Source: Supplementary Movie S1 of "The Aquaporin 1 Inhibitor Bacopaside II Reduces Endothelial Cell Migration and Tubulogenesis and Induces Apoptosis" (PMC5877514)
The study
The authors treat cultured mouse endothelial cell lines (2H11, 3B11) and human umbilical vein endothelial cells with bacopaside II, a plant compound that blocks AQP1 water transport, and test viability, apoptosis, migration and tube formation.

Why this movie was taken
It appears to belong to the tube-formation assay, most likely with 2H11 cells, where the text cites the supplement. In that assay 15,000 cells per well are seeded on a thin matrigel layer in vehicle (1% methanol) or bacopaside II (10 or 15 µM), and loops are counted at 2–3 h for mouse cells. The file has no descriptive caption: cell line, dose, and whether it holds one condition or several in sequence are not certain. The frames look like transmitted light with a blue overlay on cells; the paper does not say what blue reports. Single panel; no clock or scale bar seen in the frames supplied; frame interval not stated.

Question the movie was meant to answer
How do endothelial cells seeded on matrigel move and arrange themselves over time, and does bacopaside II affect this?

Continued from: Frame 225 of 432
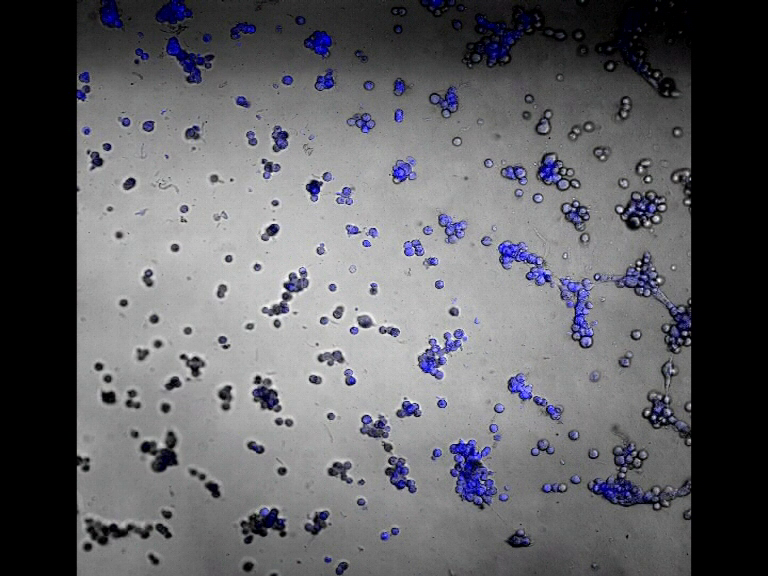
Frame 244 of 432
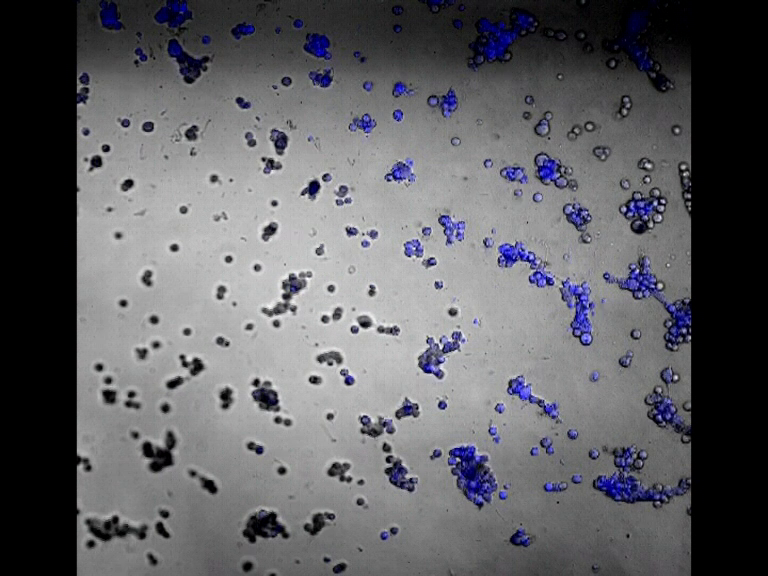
The endothelial cells are now giving up two of their long spans, with tension drawing the links back into the clumps. The small round cell at the tip of the triangular cluster's process is reeled toward that cluster, opening a clear gap on the T-shaped side. Farther down, the spindle-like cell loses its upper attachment early on and shortens toward the cluster below, still tied to it by a thin thread.

Other threads hold. The one from the triangular cluster to the edge cluster still spans its gap, and a fine thread still runs from the debris-laden clump toward the lowest clump. Probably actomyosin tension exceeded the weaker attachment of each failed span, while the stronger end held and took up the slack; without spreading or newly arriving cells nothing replaced the lost reach.

Where cells stay in contact, the tail of the lower cord remains one continuous row, and the small cluster above it draws closer through a line of small cells. The overlay strengthens here while fading elsewhere as focus shifts, so I would not read it as a cell response. No loop closes, and AQP1 block remains untested without a control.

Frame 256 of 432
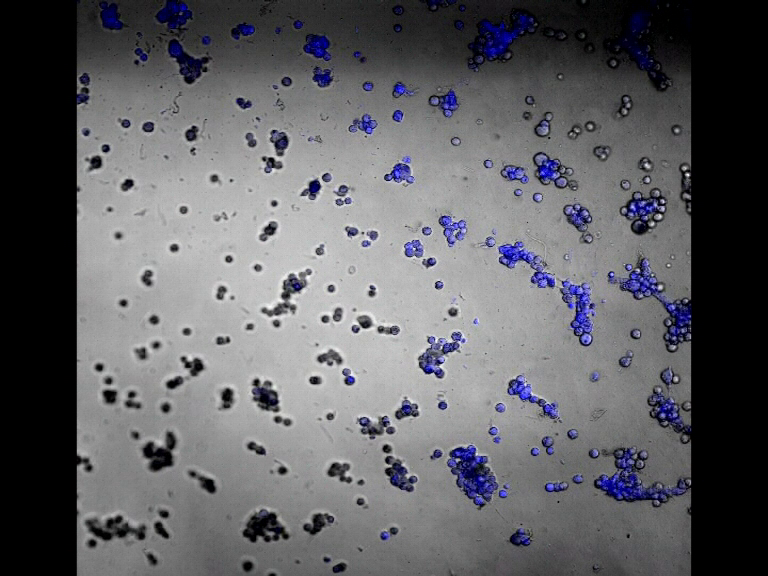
The endothelial cells hold the network left after the last spans failed: over the one new exposure here, no clump merges, no cord breaks and no loop closes. Loose fibres shift among the cells while clumps and even single round cells keep their places, so the cells are probably held by the gel rather than simply resting in still fluid.

The thread from the triangular cluster to the edge cluster persists, so adhesion at its ends still appears to balance actomyosin pull. The small cell reeled toward the triangular cluster stays just off its edge, apparently still tethered. The former spindle cell keeps its thin tether to the cluster below and a short, tapered tip on the side where it let go, as expected of a cell released at one end and still gripped at the other.

A smooth, crescent-shaped group left of centre now reads as several round cells, probably sharper detail rather than rounding. One quiet step is too short to call a pause, and without a control it cannot be attributed to AQP1 block.

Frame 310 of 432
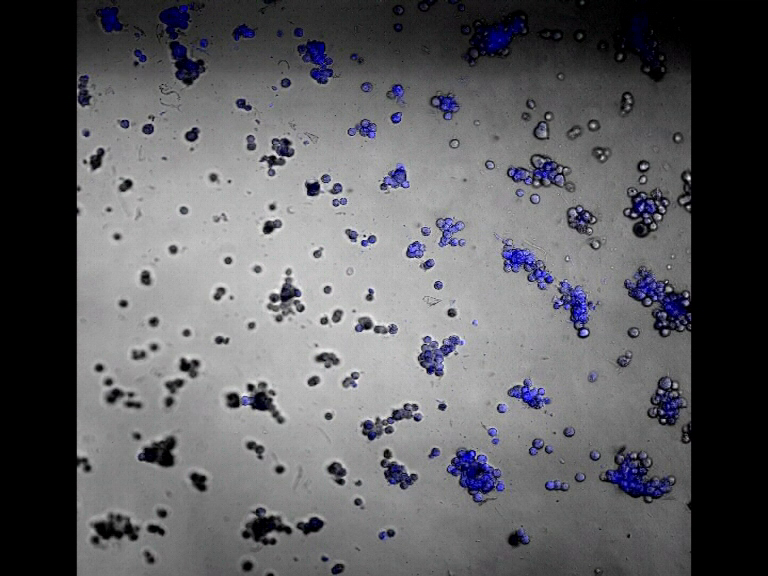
The endothelial cells contract further into islands, with cords shortening and close neighbours fusing instead of spanning gaps. The thread between the triangular and edge clusters shortens, mostly in the later part, bringing the two clumps into contact and absorbing the nearby small cell. The balanced tension there was only temporary, yet the link pulled its ends together instead of snapping, so it could carry load. The former spindle cell is likewise reeled in along its tether and ends as a round cell seated on the cluster below.

The short diagonal cord near the dense region shortens over several steps into one clump, and the lower cord's tail draws in from the field edge. Two upper clumps merge, and two groups in the lower middle come into contact, while distant single cells stay put. Probably actomyosin and cell–cell adhesion outweigh spreading on the gel.

A fine process at the upper end of the longer beaded cord shows that some reach persists. No loop closes, and AQP1 block remains untested without a control.

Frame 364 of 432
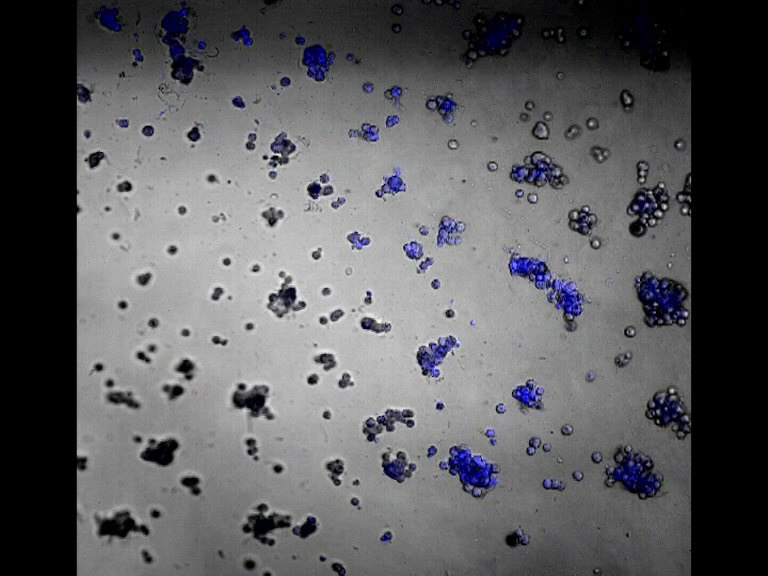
The endothelial cells are now rounding their clumps into compact islands, as touching groups merge instead of reopening gaps. The triangular and edge clusters, in contact at the last note, first press together and then become one rounded mass whose original halves are hard to tell apart. The lower cord likewise pulls in its remaining tail and ends as a blunt clump. Smaller groups do the same: a three-cell group near the centre closes up, and a dark round neighbour joins the clump left of centre late on.

This resembles aggregates minimising free surface, probably because cadherin adhesion and cortical actomyosin tension outweigh grip on the gel. Not all elongation is lost: the two halves of the longer beaded cord draw together but stay in line, and two lower-middle groups join into a curved row.

Distant single cells stay round and in place, so coalescence needs contact or close neighbours. No loop closes. Weak spreading could reflect AQP1 block, poor gel grip or failing health; without a control, these remain unresolved.

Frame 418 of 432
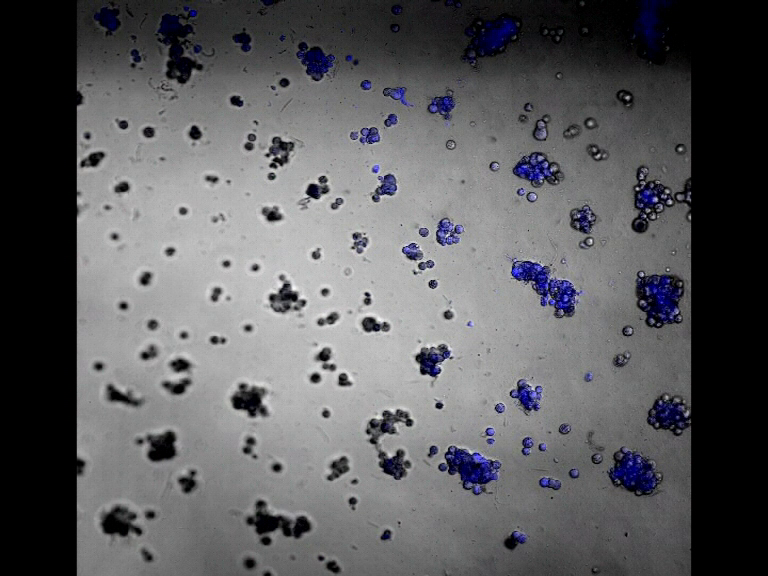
The endothelial cells continue coalescing into separate islands, and even the longest surviving cord is losing its linear form. Its lower half draws in its tail cell late in the interval and rounds up, leaving two compact lobes joined at a waist. The elongated clump in the middle rounds up earlier, two neighbouring clumps at the lower left of centre fuse, and the large mass on the dense edge gains a smoother, rounder rim. Cortical actomyosin tension and cell–cell adhesion probably still exceed the pull of matrix adhesions.

Some reach persists: the curved lower-middle row bends into a hook, and a short chain now runs from it to the clump below, partly bordering a small gap that stays open on one side. A small upper-middle group also draws out a tapered tip. The cells can therefore still extend and connect locally, so general failure of motility is unlikely. Many distant singles remain round. With no matched control, AQP1 block cannot be distinguished from weak gel grip.

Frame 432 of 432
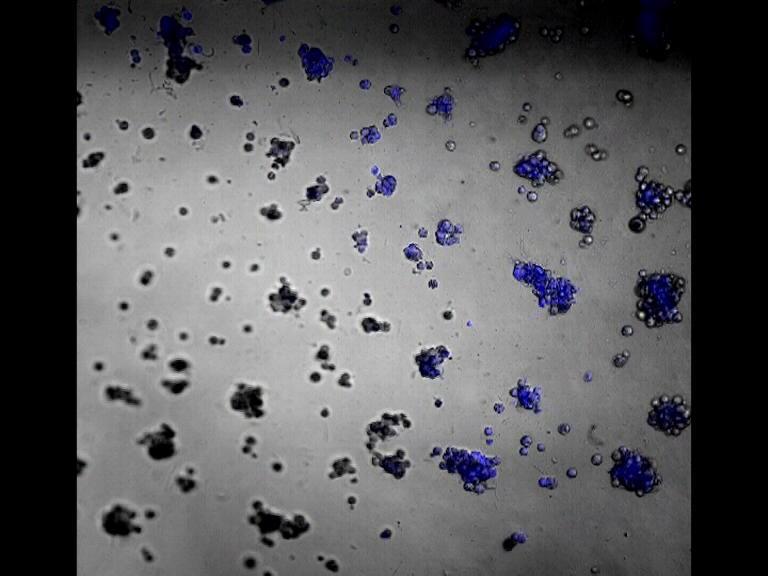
The endothelial cells end the movie still gathered in compact islands and single cells, with no stable network; these last three exposures add only small changes. The last long cord remains two thick lobes pressed together, with little further change at its waist. The small upper-middle group holds its long tapered process at first, then mostly pulls it in by the final image without having reached a neighbour, so that process was exploratory. Cell–cell adhesion and cortical actomyosin tension probably still outweigh traction on the gel.

The hook and the clump below it remain joined along one side, but their gap stays open, so this late candidate does not become a loop. Many distant singles remain round and in place.

Across the movie, the cells could reach, pull and join, but not keep bridges under load; failed anchorage or spreading is therefore likelier than absent motility. Sparse seeding is another candidate, since other cells on matrigel form isolated clusters when too few are plated to connect (PMC6834294). Reduced loop formation under bacopaside II would fit too, but without known treatment or a matched control, the movie cannot assign it to AQP1 block.

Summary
Endothelial cells on matrigel build cords by gripping the gel, extending protrusions, pulling with actomyosin and holding neighbours through cell–cell junctions. A lasting network needs gel anchorage to balance that pull. These mechanisms are known from other work, where myosin II contractility drives the patterning (PMC6834294); the movie shows only shape and position.

The cells start round and scattered (frame 1) and begin to gather in the first new image (frame 7). By frame 19 near neighbours have clustered, and from frames 37 to 69 many stretch into branched, beaded cords, with curved rows around open spaces. Two rings nearly close around frame 62, then part by frame 69. Some cords still form afterwards, including a long one in the upper dense corner by frame 94, while curved rows collapse. A small ring near the dense edge probably closes briefly (about frames 106–125) before its thinnest corner opens. Chains break into rosettes by frame 204, two long spans fail by frame 244, and a surviving thread shortens by frame 310, drawing its two clusters together. Clumps then round and fuse into islands by frame 432, while many distant cells stay single. The total outline of the cell masses falls by about half over the movie, and clumps become steadily rounder after about frame 81. Probably cohesion and contractility came to exceed grip on the gel. The movie holds about 70 images, each repeated for six or seven frames, so short stillness is not a biological pause; real times are unknown.

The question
The movie answers the first half clearly and the second not at all, so overall partly. The endothelial cells gather with near neighbours (frames 7–19), stretch and link into cords (frames 37–94), then progressively lose bridges and contract into islands (from about frame 69 to 432). I saw no lasting network loop: only gaps a few cell widths across came close to closing or closed briefly, and the late hook (frames 418–432) stays open.

Cells could reach, pull and join, so motility was not abolished; keeping links was the failure. Reduced looping under bacopaside II would fit, but so would poor gel grip, declining health, too sparse seeding, which gives isolated clusters on matrigel (PMC6834294), or ordinary late regression of a vehicle culture, as human umbilical vein cell tubes on matrigel also come apart after about a day (PMC9600603). Treatment is unidentified, no matched control is visible, and AQP1 and water flow are not imaged.

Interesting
1. Cords revert to rounded islands (frames 69, 244, 432), resembling tissue dewetting, in which cohesion and tension beat matrix adhesion. The reversal is clear; the cause is a guess. Test with gel traction measurements, low-dose blebbistatin, or cadherin- or integrin-blocking antibodies, in vehicle and drug.

2. Many isolated cells stay round and nearly in place while crowded cells elongate; ten that I followed shifted by no more than about one cell width from frame 131 to the end. Spreading may need a neighbour within reach through gel strain or contact. I am fairly sure of the pattern, though some singles may be unhealthy. Test with graded seeding density, bead tracking of gel strain and a viability dye.

3. Late islands, especially in the dense region, have compact centres fringed by distinct round cells, and one large cell remains at a clump's rim (frames 244 and 432). Rim cells could be less cohesive, newly captured or dying. I am moderately sure of the pattern, since focus and clump thickness could hide central outlines, and unsure of the meaning. Test with VE-cadherin and annexin V staining plus confocal sections.

